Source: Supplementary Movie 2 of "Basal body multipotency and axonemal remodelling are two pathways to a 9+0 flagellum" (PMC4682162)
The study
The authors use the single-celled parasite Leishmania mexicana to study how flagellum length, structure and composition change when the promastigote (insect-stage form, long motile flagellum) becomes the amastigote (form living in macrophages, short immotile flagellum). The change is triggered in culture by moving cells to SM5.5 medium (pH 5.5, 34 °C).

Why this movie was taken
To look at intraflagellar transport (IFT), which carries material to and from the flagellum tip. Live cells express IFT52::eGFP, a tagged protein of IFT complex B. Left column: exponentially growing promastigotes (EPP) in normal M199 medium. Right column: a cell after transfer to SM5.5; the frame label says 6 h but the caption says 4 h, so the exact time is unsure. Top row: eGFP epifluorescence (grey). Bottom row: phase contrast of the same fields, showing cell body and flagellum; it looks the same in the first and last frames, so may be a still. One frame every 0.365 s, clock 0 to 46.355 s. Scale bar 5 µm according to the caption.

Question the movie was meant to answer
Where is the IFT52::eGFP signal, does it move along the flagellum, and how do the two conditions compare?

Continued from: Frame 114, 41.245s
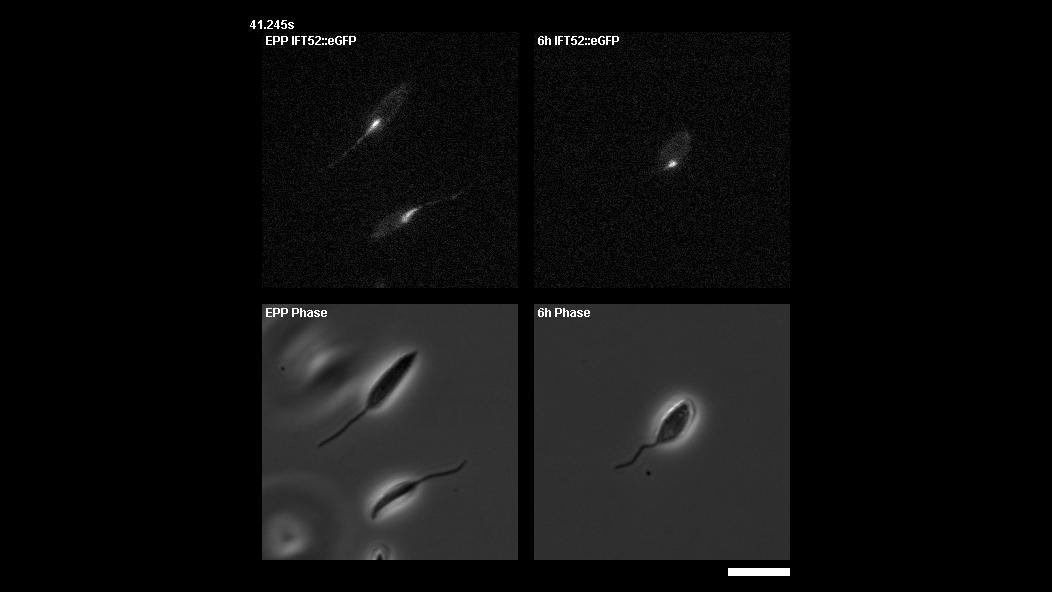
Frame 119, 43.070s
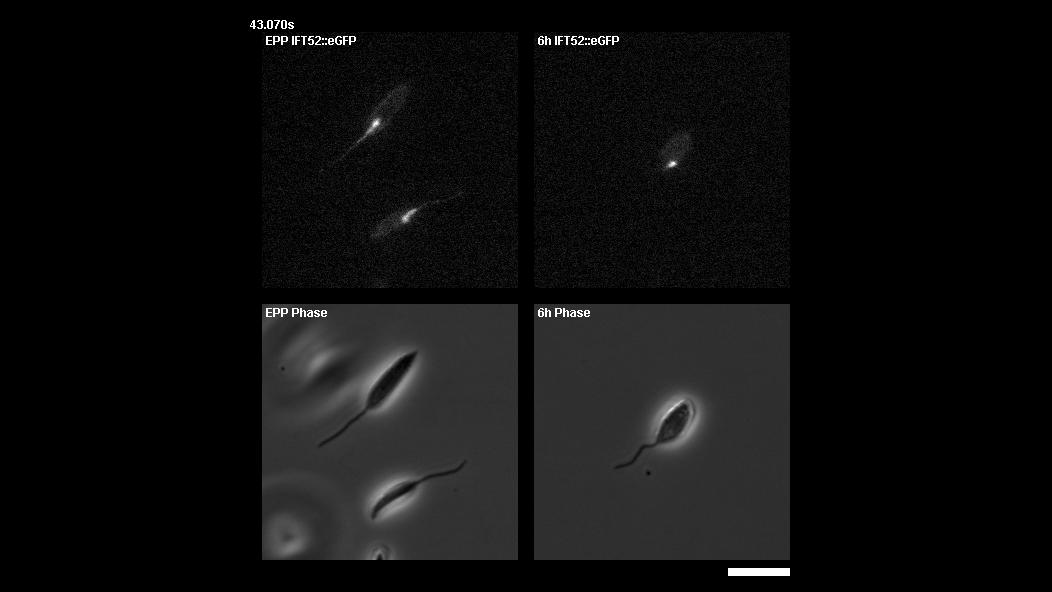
The growing promastigotes complete one IFT-B delivery while the other flagellum begins holding material near its base. In the cell that had emptied its queue, the leading IFT52 covers the last micrometre and settles at the tip at about 42.5 s. It left the base soon after 30 s and slowed or paused on the way, so this trip took about twelve seconds, against under five for an earlier train in the same flagellum. The signal at the tip is broad and dim rather than a sharp spot but persists to the end of the interval, which fits unloading and remodelling. No patch moves back, so dynein-2 return is still inferred.

In the other promastigote, a patch stands out just ahead of the basal IFT52 at about 42.3 s, and by 43.1 s it has merged into a tapering streak close to the body. This lies where the cell held IFT52 before 18 s, so material may be collecting there again rather than spreading tipward. Faint IFT52 also lies within about 0.5 µm of its tip, so the earlier shortfall there was temporary.

The SM5.5 cell does not visibly change: its IFT52 stays basal, with no resolvable train after 43 seconds.

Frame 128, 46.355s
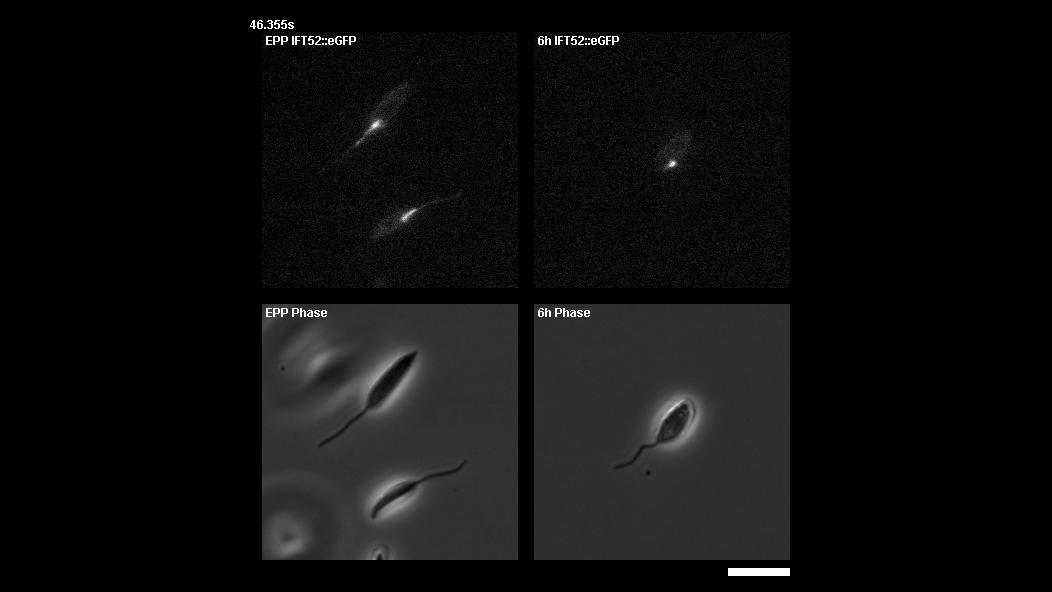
The growing promastigotes are still trafficking IFT-B as the recording ends, so transport looks sustained. In the cell that earlier held IFT52 just outside its body, the streak resolves by 44.5 s into a distinct patch roughly 0.7 µm beyond the flagellum's exit by the caption's scale. It barely moves for nearly two seconds and brightens while the distal line stays faint. Its return to a site it had emptied suggests trains may repeatedly slow there. In the cell that emptied its basal queue, IFT52 lingers at the tip through the interval, a patch pauses partway along the shaft, and the line is more even by the end. Retrograde trains were never followed with confidence.

The SM5.5 cell remains unchanged: over 46 seconds it shows basal IFT52 but no resolvable train, despite a flagellum about as long as the promastigotes'. Trains even a fifth as bright as those in a promastigote should have been detected if the flagellum was in focus. IFT therefore probably falls before the flagellum is lost, with entry or train assembly limiting. That might favour shortening by leaving axoneme turnover unreplaced, but one cell at an uncertain time cannot establish cause or exclude still dimmer trains.

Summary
Leishmania promastigotes supply the flagellum with parts from the cell body, using IFT trains that carry IFT52 within complex B. In both growing cells, a strong IFT52 pool stays at the flagellum base for all 46 s while patches run outward along the shaft. In one cell, single trains can be followed from the exit to the tip, leaving at about 14.3 and 19.5 s and arriving at about 19 and 25 s. A larger group builds up at its base until about 30 s, leaves, splits, pauses, and its leading part reaches the tip at 42.5 s. The other cell holds IFT52 just outside its body until about 17 s, then releases it tipward. Tipward speeds are about 0.2–0.9 µm/s by the caption's scale, probably by kinesin-2, and roughly double if the bar is really 10 µm, which the cell proportions suggest. IFT52 lingers at the tip for one to a few seconds. No return by dynein-2 could be followed with confidence. The SM5.5 cell keeps its basal pool and a short stub, but no train appears along its substantial flagellum. It has therefore probably reduced train entry or assembly before losing the axoneme.

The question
The movie answers this largely. Location is clear for these cells: at 0, 22.3 and 38.0 s, growing promastigotes carry IFT52 at the base and along the shaft, while the SM5.5 cell has it essentially at the base only, with average signal along its flagellum less than a tenth of a promastigote's. Movement in promastigotes is directly visible as single patches travelling tipward, for example at 14.3–18.7 s and 19.7–25.5 s. Retrograde movement is unresolved; faint backward streaks do not stand out from noise or from crossing trains. The SM5.5 cell shows no flagellar movement from 0 to 46.4 s, and trains even a fifth as bright as a promastigote's should have shown if the flagellum was in focus. With one treated cell, an uncertain time and possible dim or out-of-focus trains, this shows a difference, without proving that IFT stops or causes shortening.

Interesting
IFT52 in one promastigote collects just outside the body until about 17 s, moves off tipward over about two seconds, and collects there again from about 43 s. Trains may slow where the flagellum leaves its pocket, then go together. Confidence in the holding and release is moderate, and in the cause low; L. mexicana trains are known to stall, more often when flagella are adhered to glass (PMC11148470). More cells with a pocket-neck marker, free and adhered, would test this.

Trains in one flagellum differ about threefold in speed: the train leaving at 14.3 s crosses in under five seconds, while the group leaving after 30 s takes about twelve. Larger or crowded trains may move more slowly or pause on the way. Confidence in the difference is high, and in the reason low. Relating train brightness to speed in many flagella would test it.

Cytoplasmic IFT52 in the SM5.5 cell falls by more than half over 46 s while its basal pool loses only about a sixth; promastigotes show the same trend more weakly. Bleaching probably explains the cytoplasmic loss, and the base may stay bright because it gathers complexes from the cytoplasm. Confidence is low, since display scaling and partial saturation could hide basal loss. FRAP of the base with bleaching controls would measure exchange in each condition.

